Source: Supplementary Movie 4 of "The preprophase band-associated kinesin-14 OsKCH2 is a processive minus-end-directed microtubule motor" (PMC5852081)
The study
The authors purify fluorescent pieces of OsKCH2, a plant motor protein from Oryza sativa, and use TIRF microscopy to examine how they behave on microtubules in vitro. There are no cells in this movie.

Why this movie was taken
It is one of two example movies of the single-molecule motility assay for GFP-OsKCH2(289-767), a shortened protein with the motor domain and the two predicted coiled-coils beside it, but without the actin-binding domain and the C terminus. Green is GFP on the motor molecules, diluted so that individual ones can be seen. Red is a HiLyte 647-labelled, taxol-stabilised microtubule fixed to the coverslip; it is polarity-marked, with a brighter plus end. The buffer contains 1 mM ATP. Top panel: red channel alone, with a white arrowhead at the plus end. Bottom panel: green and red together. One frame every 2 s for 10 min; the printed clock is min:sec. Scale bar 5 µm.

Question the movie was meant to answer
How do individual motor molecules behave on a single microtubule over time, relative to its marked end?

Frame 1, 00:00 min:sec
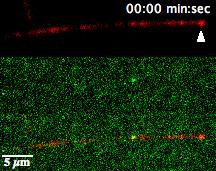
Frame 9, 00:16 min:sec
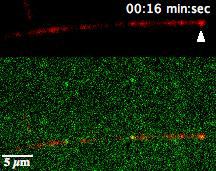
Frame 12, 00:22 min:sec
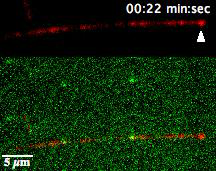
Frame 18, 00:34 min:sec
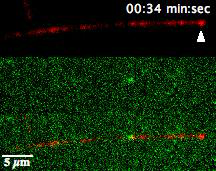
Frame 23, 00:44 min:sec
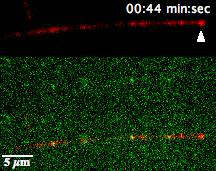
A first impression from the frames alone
A sparse GFP-OsKCH2(289-767) spot walks about 11 µm toward the minus end without actin, cargo or a visible cluster. Frames: a dim spot keeps moving away from the arrowhead, from about 20.3 to 31.7 µm by 01:52, near 0.1 µm/s, while a neighbour on the same lattice barely moves, which excludes stage drift. A second long run goes from about 4 µm at 05:21 to 13.4 µm at 06:56 (frames 161-208). Known: most kinesin-14s are nonprocessive as lone dimers and need teams for sustained minus-end travel. Inference: this fragment probably takes many successive ATP-driven steps, so the motor domain and adjacent coiled-coils may be enough for processivity. The movie does not count motors per spot and shows no nucleotide control.

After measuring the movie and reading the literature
Rice motor fragment walks alone toward minus end
Faint fluorescent spots of a shortened rice kinesin-14 glide for micrometres along a microtubule, away from its plus end, at about 0.1 µm per second; this is real, but it is the paper's own main result, plotted from this same movie.

Most kinesin-14 motors let go of the microtubule quickly unless they work in teams. The first reader saw a faint spot of a shortened rice kinesin-14 travel about 11 µm from the marked plus end and inferred that the fragment walks processively. Both hold, and both are the headline of the source paper. What this movie cannot test is the number of motors in that spot, or what happens without ATP.

In a kymograph along the microtubule, thin tracks slope away from the plus end. Linking spots with no preferred direction gave 16 tracks of 16 s or longer: 12 moved at least 1 µm minusward, none plusward, and 4 moved less than 1 µm. Off the microtubule there were no tracks, and shuffled frames gave none that moved 1 µm. The claimed run goes from 20.3 to 31.8 µm at 107 nm/s and the second from 4.2 to 13.2 µm at 93 nm/s; the microtubule does not drift.

Two details need correcting. Near its end the claimed run slows and vanishes, and a spot appears 1.1 µm ahead within 4 s. The unbroken part is 8 to 9.5 µm; the rest may be a second molecule (inference). The neighbour said to barely move itself creeps 6.6 µm minusward in ten minutes.

The behaviour repeats in Movie 3, with the same protein (8 of 12 tracks), and in Movie 5, a forced tetramer (43 of 57), with none plusward. It is absent in Movie 9, without CC2 (0 of 8), and Movie 7, the related OsKCH1 (0 of 3), where bindings last 9 s at most. Each is one microtubule. A cruder window scan did assign some windows plusward slopes (38 of 300 here), which linked tracks did not support.

The paper plots this movie as the right kymograph of Fig. 2f, with the same tracks. From 332 tracks it reports 115 nm/s and a 4.6 µm run length, with mostly one- or two-step bleaching, sedimentation as a dimer, and a tetramer that runs 16.5 µm. A reviewer pressed the clustering alternative; the authors answered with bleaching on microtubules and the tetramer. The guess about the coiled-coils is sharpened: CC1 holds the dimer together, while CC2 does not dimerise but is needed for processivity.

Earlier processive kinesin-14s differ: Kar3 needs a non-motor partner and KlpA goes the other way.

One leftover, the slow spot's brief speed-up when a runner reaches it, happened in one of about four meetings, so I do not build on it. The finding is real, correctly read, and already published in this paper.

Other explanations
- Inadvertent clusters or coupled dimers: about 5% for typical dim runners, higher for any single long run such as the one claimed. For: clustering of nonprocessive kinesin-14s gives processivity (cited), and a reviewer raised this. Against: bleaching on microtubules in motility buffer without ATP, sedimentation, and a longer run length for the tetramer.
- Stage drift: excluded, 0 px.
- Diffusion, with or without bias: under 2%. Tracks moving at least 1 µm were 12 minusward, 0 plusward here, and 8 to 0 in Movie 3.
- Noise or tracker artefact: under 1%. No moving tracks off the microtubule or in shuffled frames.
- Two molecules joined into one 11 µm run: about 70% for the last 2 µm. This shortens the run but leaves processivity intact.

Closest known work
- PMC5852081 (opened, source paper): nearest; same construct, same movie, same conclusion. Nothing is left as new.
- PMC4338441 (opened, passages): yeast Kar3 is processive as a heterodimer with Cik1 or Vik1; Kar3 homodimers were not. It also cites weakly processive motion of the Ncd homodimer at very low ionic strength.
- PMC5216134 (opened, passages): fungal KlpA homodimer is processive, but toward the plus end; its brighter minus-end movers were read as aggregates.
- PMC8298521 (opened, passages): moss KCHb moves toward the minus end in cells at 463 nm/s, not a purified dimer.
- Jonsson 2015 (Nat. Plants; not opened, seen only as cited): a plant kinesin-14 that needs clustering.

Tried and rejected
- First tracker with no corridor jumped from the claimed run to the bright neighbour; its numbers for runs A and D were discarded.
- First Movie 3 kymograph was placed off the microtubule by the automatic offset search; redone at offsets 58, 60 and 120, which agree. Movie 3 window and track counts use the corrected one.
- 20-s slope scan gave zero at every speed in Movies 7 and 9, uninformative because bindings there last under 10 s; in this movie it peaked at 60-90 nm/s minusward but had broad tails.
- 8-s window scan overlaps and is noisy: with all spots 205 of 484 windows were minusward, 250 near zero, 29 plusward. It called 4 of 7 Movie 9 windows and 3 of 5 off-microtubule windows minusward, so it cannot carry direction on small counts; replaced by linked tracks.
- Thresholded event durations gave a 5.8 s maximum in Movies 7 and 9; linking gives 9.0 s. The larger figure is used.
- Motor number from spot brightness: rejected because of display clipping, compression and overlap.

